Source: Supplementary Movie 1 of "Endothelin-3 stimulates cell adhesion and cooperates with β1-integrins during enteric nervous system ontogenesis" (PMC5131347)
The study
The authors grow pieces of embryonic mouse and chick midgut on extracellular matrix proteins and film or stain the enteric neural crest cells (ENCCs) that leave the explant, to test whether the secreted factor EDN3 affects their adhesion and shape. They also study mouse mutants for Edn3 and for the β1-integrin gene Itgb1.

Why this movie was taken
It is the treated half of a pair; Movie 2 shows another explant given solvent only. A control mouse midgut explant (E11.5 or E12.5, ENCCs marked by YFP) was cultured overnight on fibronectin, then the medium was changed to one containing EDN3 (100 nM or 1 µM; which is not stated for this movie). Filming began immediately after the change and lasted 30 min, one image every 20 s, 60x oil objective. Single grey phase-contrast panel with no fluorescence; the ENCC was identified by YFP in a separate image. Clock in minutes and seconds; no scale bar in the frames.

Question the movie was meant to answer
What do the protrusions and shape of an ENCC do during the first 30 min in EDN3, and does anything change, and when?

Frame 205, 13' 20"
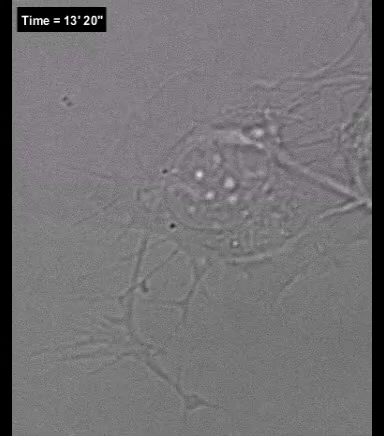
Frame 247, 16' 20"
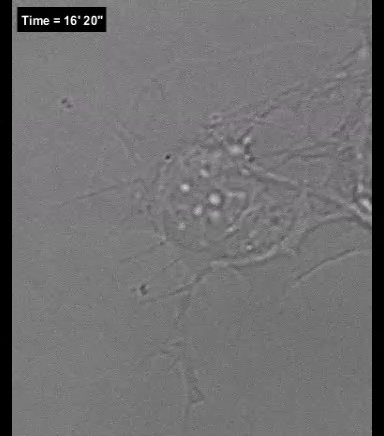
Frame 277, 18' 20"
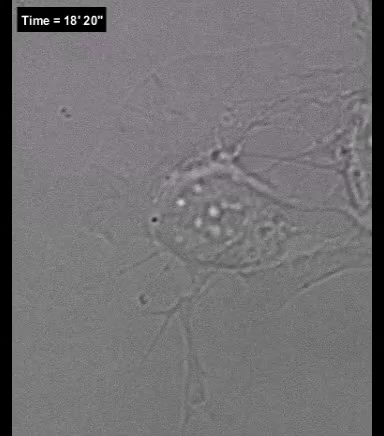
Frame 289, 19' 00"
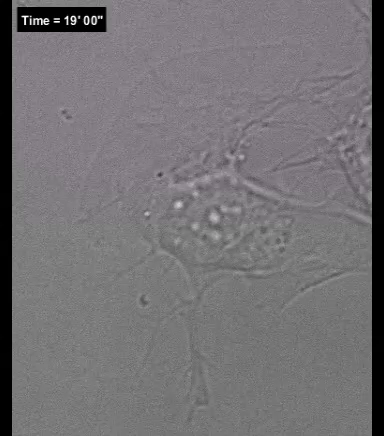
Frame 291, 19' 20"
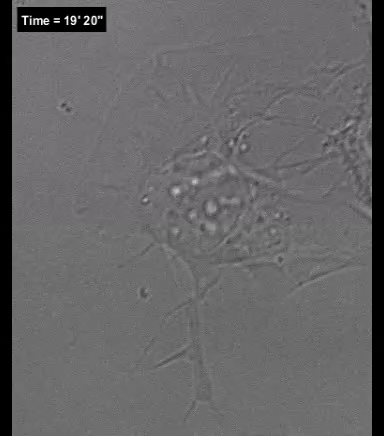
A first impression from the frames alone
A broad thin lamellipodium starts about 10 min after EDN3 and keeps advancing for many minutes. Seen: until about 10 min the flank is narrow, ragged and filopodial. From about 10 min 40 s a faint smooth front lies beyond it and moves outward against fixed substrate debris until about 25 min, while filopodia elsewhere come and go. Known: EDN3 acts through EDNRB, and receptor signalling can reach actin and adhesions within minutes. Inference: the delay suggests a signalling-driven switch from filopodial to sheet protrusion, or a threshold of new adhesions. Spontaneous repolarisation or medium-change stress could look the same in one cell without pre-treatment footage.

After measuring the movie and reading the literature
Thin sheet spreads ten minutes after endothelin-3
About ten minutes after the gut factor endothelin-3 is added, the one nerve-precursor cell filmed pushes out a thin, smooth sheet that advances for many minutes, which is what the authors themselves described, pictured and counted.

The observation is real in the one treated cell filmed (1 of 1), and it is the paper's own headline for this movie. What the movie cannot test comes first: whether this cell would have done the same without endothelin-3, and through which receptor or actin route. No pre-change footage, second treated movie or inhibitor is available.

Enteric neural crest cells on fibronectin normally make restless filopodia, ruffles and short-lived sheets. I reduced the file to its 91 true images and registered them to a speck on the substrate. A thin smooth arc is faint at 10:20-11:00 and clear by 11:20. On the diagonal kymograph it moves outward continuously until about 25 min. Its contrast beats shuffled images in 7 of 9 fits after ten minutes and 0 of 3 before, one narrowly. Its speed is roughly 0.3-0.7 um/min. Speck contrast is stable through onset, so a focus change is unlikely.

Several measurements count against the simple story. A ragged border already moves outward from about 5 min. The step from 9:40 to 10:00 is the most abrupt in the film, correlation 0.19 against a median of 0.53, so either the cell reorganised quickly or time is missing; onset is uncertain by a minute or two. Filopodia continue beside the sheet, so this is not a switch. The solvent cell shows no comparable long smooth advance in kymographs (0 of 1), but a wider automatic scan flagged outward runs there too and did not separate the movies. The treated cell was also broadly spread before filming, so re-spreading is a live rival.

Causation rests on the paper's counts: 21% of 261 mouse and 72% of 38 chick cells formed a large stable lamellipodium 10-15 minutes after endothelin-3, with no change in membrane dynamics in 193 and 49 solvent cells. Most mouse cells therefore did not respond this way. Focal adhesions about double by 30 min, and WAVE2 and actin staining fit branched-actin growth; whether adhesions set the delay is untested.

The Movie 1 legend states the finding almost word for word, and Fig. 2b prints these frames with arrows on the sheet. The nearest other paper opened, on endothelin-3-gated calcium and contractility, does not describe the sheet in the passages read. My additions are a rough speed and the 10:00 jump, neither a new finding. Interest is low.

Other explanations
1. Spontaneous protrusion or re-spreading after handling (about 30% for this cell). For: Fig. S4a shows this cell broadly spread before filming, Fig. 2b narrower just before the change; the solvent cell also extends sheets and the scan flags runs in it. Against: control runs are short or retract; the paper's counts. Not testable without pre-change footage.
2. Medium-change stress (about 5%). For: filming starts at the change. Against: solvent medium was changed too, no change reported in 193 mouse cells.
3. Focus effect (about 3%). Against: speck contrast steady across 10:00; the line moves for over 10 min.
4. Another cell's edge (about 5%). For: processes and another cell at upper right, no YFP during filming. Against: the arc wraps this flank; the authors' arrows assign it to this ENCC.
Timing rivals, which would not remove the front: missing minutes at 10:00 (about 40%; Movie 2 shows no outlier at 10:00 but its baseline correlation is low); or the first 10 min being the pre-change recording (about 5%; against: Fig. 2b's -2 to 0 min panels do not look like clock 8:00-9:40, while +13 to +16 panels fit clock about 13:00-16:00, matched by eye).

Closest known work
PMC5131347 (source, opened): same cell, movie, timing, explanation, counts and solvent controls. What is left as new: only a rough front speed and the unmentioned 10:00 image jump.
PMC12876838 (opened at matching passages): EDN3/EDNRB-gated calcium activity in mouse ENCCs raises contractility and traction; it notes abrupt lamellipodium detachment after calcium transients (n = 4 events). Same factor and cells; no delayed sustained sheet in the passages read.
PMC4101823 (not opened, search): individual ENCC behaviour in gut; background only.
The source's ref. 13 (not opened, described): EDN3 rapidly raises RAC activation in gut explants.

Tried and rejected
Template tracking of the speck failed; replaced by local-minimum tracking. Median-filtered drift correction was dropped because the jitter is real between images. A simpler line fit without nulls was superseded by; it locked onto inner structures on some lines and windows. The wide automatic scan did not discriminate: it flags the advancing front in Movie 1 (e.g. z 8.7 at 11.7 and 13.3 min) but also cell-body edges, runs before 10 min, a field-edge residue at 140-155 degrees near px 155-160, and runs in the solvent cell (up to z 9.1 at 0 min), with only 12 shuffles per test. The control's speck is absent before about 6 min, so that part is not drift-corrected. Four literature searches gave no independent report of the same sheet.

